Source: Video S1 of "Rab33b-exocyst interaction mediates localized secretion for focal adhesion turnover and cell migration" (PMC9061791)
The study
The authors study Rab proteins, small GTPases that regulate intracellular trafficking, and ask whether and how they affect cell migration. They work in cultured human U2OS osteosarcoma cells. This movie concerns Rab33b, previously described at the Golgi apparatus.

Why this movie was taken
It is part of the live imaging of Rab33b together with focal adhesions, the sites where a cell is anchored to its substrate. Cells were co-transfected with GFP-Rab33b (green) and RFP-tagged vinculin, a focal adhesion marker (red). No knockdown is mentioned for this movie. It is a single panel, a magnified boxed area of one cell, imaged by confocal microscopy every 5 s; the printed clock runs from 0 to 70 sec. No scale bar is visible in the two frames seen. A white arrow and arrowhead, added by the authors, appear in some frames.

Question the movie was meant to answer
How does the GFP-Rab33b signal behave over time relative to the focal adhesions?

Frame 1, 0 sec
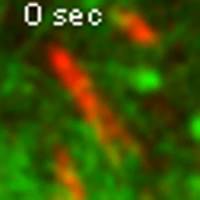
This U2OS cell grips its substrate through focal adhesions, where integrins bind the matrix outside and, through talin and vinculin, couple to contractile actin bundles inside. RFP-vinculin marks three main adhesions here, elongated and roughly parallel, as expected when stress fibres pull along a shared axis. The longest tapers and seems to split at one end, so it may be two adhesions side by side. Their length suggests mature, load-bearing contacts rather than newly formed ones.

Rab33b is a small GTPase that, when GTP-bound, sits on membranes and recruits effectors; earlier work placed it at the Golgi. Here GFP-Rab33b concentrates in two bright, compact puncta, probably vesicles or small clusters of them, lying in the cytoplasm between adhesions. The weaker, uneven signal around them could be cytosolic protein, dimmer carriers or out-of-focus membrane, and overexpression may add to it.

At this moment the bright puncta are separate from the strong vinculin plaques. Signals mix along the lower adhesion and at the tapered end of the long one, but at this resolution that could be diffuse Rab33b above or beside them. The 5-second sampling tests whether Rab33b carriers travel to adhesions and stay, as delivery of cargo there would predict, or merely pass by.

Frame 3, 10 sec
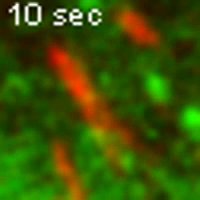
Rab33b membranes are moving while the adhesions stay anchored. The three vinculin plaques keep their orientation and nearly their positions, as expected for loaded contacts that remodel over minutes, so the carriers' movement is not drift of the cell. The Rab33b punctum between the upper and long adhesions moves away from the upper one in the first 5 s, running roughly alongside the long plaque without nearing it, then comes part of the way back, while its outline changes from elongated to lobed to oval. The second punctum moves only slightly. This looks like short, reversing steps rather than a sustained run, perhaps a motor-driven carrier switching direction or a loosely tethered cluster. The changing outline could be tubulation, several vesicles rearranging or simple rotation.

Neither bright carrier has reached a strong plaque. A dimmer Rab33b spot beside the split end of the long adhesion is present at both 5 and 10 s, making it a better candidate for contact. Rab33b over the lower adhesion falls slightly and is no stronger than in the cytoplasm beside it, which favours overlying cytoplasm or passing membrane there over stable Rab33b residence.

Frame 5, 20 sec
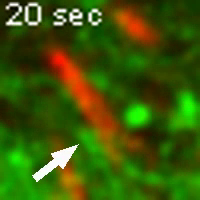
A Rab33b carrier now appears to make a long, directed move toward the long adhesion. From 10 to 15 s the punctum below the upper adhesion rounds up and shifts slightly; by 20 s a similar round punctum lies beside the long adhesion's tapering end, close but not overlapping vinculin. The jump in 5 s is about twice the width of the long plaque, which suggests motor transport, probably along a microtubule, rather than the tethered jitter I considered earlier. The two bright carriers could have exchanged places between frames, though the matching round shape and brightness argue against it. The other punctum has become elongated with a dim flank, perhaps tubulating or separating. By 20 s another compact Rab33b spot also stands out beyond the lower adhesion, well away from the long one.

The authors' arrow marks dimmer, elongated Rab33b membrane along the opposite side of the split end. Signal was already there at 10 and 15 s, changing shape, so membrane may linger or arrive repeatedly at this contact. Adjacency alone does not show docking or fusion. Over the lower adhesion Rab33b rises slightly but still does not exceed the neighbouring cytoplasm, so nothing shows enrichment there.

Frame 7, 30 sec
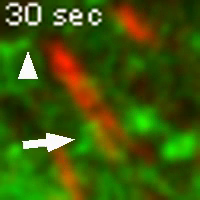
The membrane the authors are tracking stays at the split end of the long adhesion while changing shape, favouring a lingering contact over a simple fly-by. Rab33b there condenses from a streak into a compact spot at 25 s, then stretches along the flank by 30 s, its upper end meeting vinculin near the split. One flexible tubular carrier, perhaps held near microtubule ends, could do this, but so could successive carriers.

The brighter round carrier halts after its apparent run, remaining beside the adhesion for 10 s. By 30 s it is dimmer with a spread halo, which could mean membrane dispersing or the carrier leaving the focal plane; fusion is not shown. The other bright carrier moves away from the upper adhesion and becomes two-lobed, possibly two vesicles or a bent tubule.

The new arrowhead marks branched Rab33b signal near the long adhesion's opposite end, still separate from it. Vinculin looks patchier midway along the plaque, but the adhesion persists, so disassembly is not established.

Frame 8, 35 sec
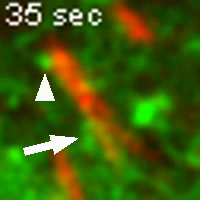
A Rab33b carrier now appears to reach the long adhesion's unsplit end. The branched membrane marked 5 s ago has thinned out, and a compact Rab33b spot touches the side of the vinculin plaque, with the authors' arrowhead moved to follow it. A vesicle or tubule tip probably travelled there along a microtubule, although one frame interval cannot exclude a separate carrier rising into focus. The neighbouring vinculin shows more mixed signal, perhaps because Rab33b membrane overlaps the plaque, but transfer of cargo is not shown.

At the split end, the arrowed Rab33b streak still lies along the flank, so that contact outlasts this newer one.

Away from the plaque, the two-lobed carrier has gone from its place, while the rounder one is bright again with a side lobe. The two may have met, or one left the focal plane. This recovery weakens my suggestion that the rounder carrier was dispersing. The adhesions themselves hold position.

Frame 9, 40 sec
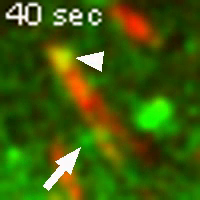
The Rab33b carrier that touched the unsplit end of the long adhesion now seems to have moved onto it. The separate spot beside the plaque is gone, and strong Rab33b signal coincides with vinculin at that tip, where the authors have moved the arrowhead. Until 30 s this tip was among the places poorest in Rab33b although vinculin was strong, so vinculin signal leaking into the Rab33b channel cannot explain the overlap. The step is only about one spot width, so a short motor-driven move or capture at a microtubule end near the plaque could explain it. The Rab33b signal also more than doubles, however, so simple sliding is not enough: a second carrier may have joined, or the membrane came closer to the focal plane. The overlap still cannot separate docking or fusion from a vesicle lying just above the plaque.

Next to the tip, fainter Rab33b now forms a rounded patch wider than the plaque, reaching past both flanks. It could be spread membrane or a larger compartment overlying the adhesion.

At the split end, the arrowed streak has shortened to a compact, dimmer spot beside the flank, with a mixed patch next to it on the vinculin. Part of that membrane may have shifted onto the adhesion, or the tubule may simply have retracted. The large carrier and its side lobe now form one elongated body, consistent with clustering, though fusion is unproven.

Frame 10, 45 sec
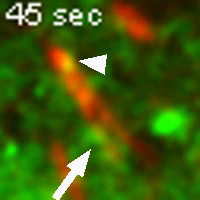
Rab33b membrane is now lost from one contact while it closes on the other. At the unsplit end of the long adhesion, the strong overlap has shrunk within 5 s to a small spot on the plaque's side, slightly nearer its middle, with more than half of the Rab33b signal gone. Vinculin at the tip is still strong, so the change lies in the Rab33b membrane, not in the adhesion coming apart. A docked vesicle that fused would lose signal this way, and so would Rab33b leaving the membrane after GTP hydrolysis, but a carrier sliding along or rising out of focus fits equally well.

The faint rounded Rab33b patch beside this spot persists and extends past both flanks of the plaque. Membrane spreading from a fused carrier could look like this, but the patch was already present while the bright spot was at its strongest, so it is not simply the lost signal redistributed. A larger compartment lying over the adhesion, with the compact spot at its edge, explains it as well.

At the split end, the compact Rab33b spot has broadened and now meets the vinculin branch without a clear gap. That favours membrane shifting onto the adhesion over the simple retraction I allowed at 40 s.

The large carrier has become a compact oval and moved away from the long adhesion, so its earlier halt nearby was not permanent capture.

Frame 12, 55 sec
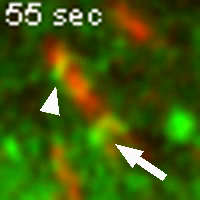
Rab33b membrane now lies on the long adhesion at both contacts instead of only touching its edges. At the split end, a Rab33b spot sits on the vinculin by 50 s while another appears on the opposite flank. By 55 s an arched band runs across the branches, with its brightest part back on the original flank. A flexible tubule bending over the plaque could do this, as could two carriers meeting there.

At the unsplit end, the small edge spot fades further by 50 s. By 55 s a short Rab33b band runs obliquely from the middle of the plaque to the opposite edge, the flank where a carrier first touched at 35 s, and the authors' arrowhead now points there. One carrier may have slid back over the plaque, or a second may have arrived. The faint rounded patch persists and at 55 s has a paler centre, so it looks ring-like, with the bright band on its rim. A patch of freshly fused membrane should spread and fade; a rim that stays and sharpens instead suggests a larger rounded compartment lying over the adhesion, although its identity is unknown. This weakens the fusion reading I allowed at 45 s.

Vinculin at the tip is about 15% lower at 55 s, but it dipped as much at 10 s with no Rab33b there, so a causal effect is unproven.

The large carrier stays away from the plaque, so brightness alone does not predict contact.

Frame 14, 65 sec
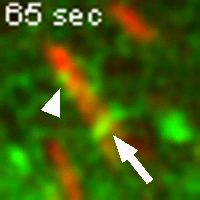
Rab33b membrane keeps engaging both ends of the long adhesion, but its shape at each contact changes within seconds. At the unsplit end, the oblique band gathers by 60 s into a bright spot coinciding with vinculin. By 65 s less than half of that signal is left, mostly in a small spot on the flank nearer the middle. A similar gain and loss occurred at 40-45 s, so this site probably captures carriers repeatedly, or one carrier shuttles over it. Fusion could explain either loss, but so could movement out of focus. The ring-like patch is still there at 60 s; by 65 s it is brighter, with the flank spot at one edge and a second, dimmer spot at the opposite edge, so the compact spots may be parts of one larger Rab33b structure.

Vinculin at this tip is strong again, so the weakening I noted at 55 s was a passing fluctuation, not the start of disassembly.

At the split end, the arched Rab33b membrane shrinks and dims at 60 s, then returns as a brighter band across the plaque, with a spot and thin extension on the opposite flank. Rab33b over this part of the plaque has stayed above its earlier level since 50 s, so this contact is more lasting than the one at the other end. A flexible tubule regathering or a new carrier arriving could produce the recovery. The large carrier becomes lobed but stays away from the plaque.

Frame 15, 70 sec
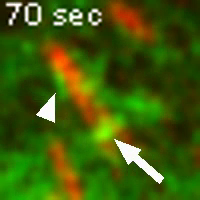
The two contacts on the long adhesion end the movie in different states. At the split end, the Rab33b band condenses into a bright spot on the vinculin, still joined to a smaller spot on the opposite flank. Rab33b has been on or beside this end at nearly every time point, so the site probably retains a flexible carrier or keeps recruiting new ones. At the unsplit end, the flank spot stretches into a dim streak alongside the plaque, as a tubule sliding off might. The dimmer spot seen on the other flank at 65 s has enlarged and shifted onto the plaque's edge. Streak and spot lie at opposite sides of the faint rounded patch, whose centre has filled in; the patch has now lasted about 30 s without fading, unlike membrane dispersing after a single fusion.

The large carrier has left its place, and a dimmer, elongated Rab33b body now lies closer to the plaque. It may have moved there while stretching or leaving focus, so its earlier separation was not lasting.

Over 70 s the adhesions persist and creep only slowly along their length, the upper one most, by about a fifth of its length, while Rab33b membranes repeatedly visit the long one. That fits dynamic contact, but cargo delivery and any effect on adhesion turnover remain untested here.

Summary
Focal adhesions hold this U2OS cell to its substrate, linking integrins through talin and vinculin to contractile actin. Rab33b, when GTP-bound, sits on membranes and recruits effectors. Here the adhesions persist for 70 s and only creep along their length, the upper one most, while Rab33b membranes move and change shape within single 5 s intervals.

At 0 s the bright carriers lie apart from the strong vinculin plaques. From 10 to 35 s, dimmer Rab33b membrane lingers beside the split end of the long adhesion. At 35 s a carrier touches the unsplit end, previously poor in Rab33b, and at 40 s strong Rab33b overlaps vinculin there. More than half of that signal is lost by 45 s; a band runs from mid-plaque to one edge at 55 s, gathers at 60 s and shrinks by 65 s. From about 40 s a fainter, rounded Rab33b patch, wider than the plaque, also lies over this region; it looks ring-like at 55-60 s and lasts to the end. At the split end, Rab33b moves onto the plaque by 50 s, arches across it at 55 s and forms a bright spot on it at 70 s. Microtubule motors probably move these carriers, but neither microtubules nor cargo are labelled.

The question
The movie answers partly. Rab33b signal is mobile and meets the adhesion at two places in different ways: bright overlaps come and go within 5-10 s at the unsplit end, while at the split end Rab33b lingers beside the plaque and then stays on it for the last 20 s, changing shape. The 20 s frame shows membrane beside the split end, 40 s shows overlap at the unsplit end, 55 s shows a band across the split end and a partial one at the other, and 70 s shows a spot on the split end. The approaches and overlaps are clear. Docking and fusion are not, because membrane just above a plaque would look the same, and 5 s gaps prevent certain tracking of individual carriers. One region of one overexpressing cell cannot show whether contacts exceed chance or alter the adhesion.

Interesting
1. Rab33b returns to the same two sites. They may be capture points: in other work talin and KANK1 recruit microtubule-stabilizing complexes to focal adhesions [PMC4995097], and secretion concentrates at hotspots beside some, but not all, adhesions [PMC6605799]. Confidence is moderate for recurrence and low for mechanism. Test by imaging microtubule tips, depleting CLASP or KANK, and comparing contacts with randomly placed plaques.

2. A faint rounded Rab33b patch overlies the long adhesion from about 40 s, with brighter spots and bands at its edge. It persists about 30 s and becomes ring-like instead of fading, so a larger compartment lying over the plaque fits better than membrane spreading after one fusion. Confidence is moderate that the patch is real and low for its nature. Test with faster TIRF or three-dimensional super-resolution imaging, plus a pH-sensitive cargo reporter for fusion.

3. The brightest carrier approaches the long adhesion by 20 s and later moves away without clear overlap, while dimmer membranes make the contacts. Rab33b may mark different compartments: perhaps Golgi-derived carriers, or autophagy-related membranes, since GTP-bound Rab33B binds ATG16L1 [PMC7395093]. Confidence is low, with so few carriers. Test by co-imaging Rab6, ATG16L1 and endosome markers with endogenously tagged Rab33b.

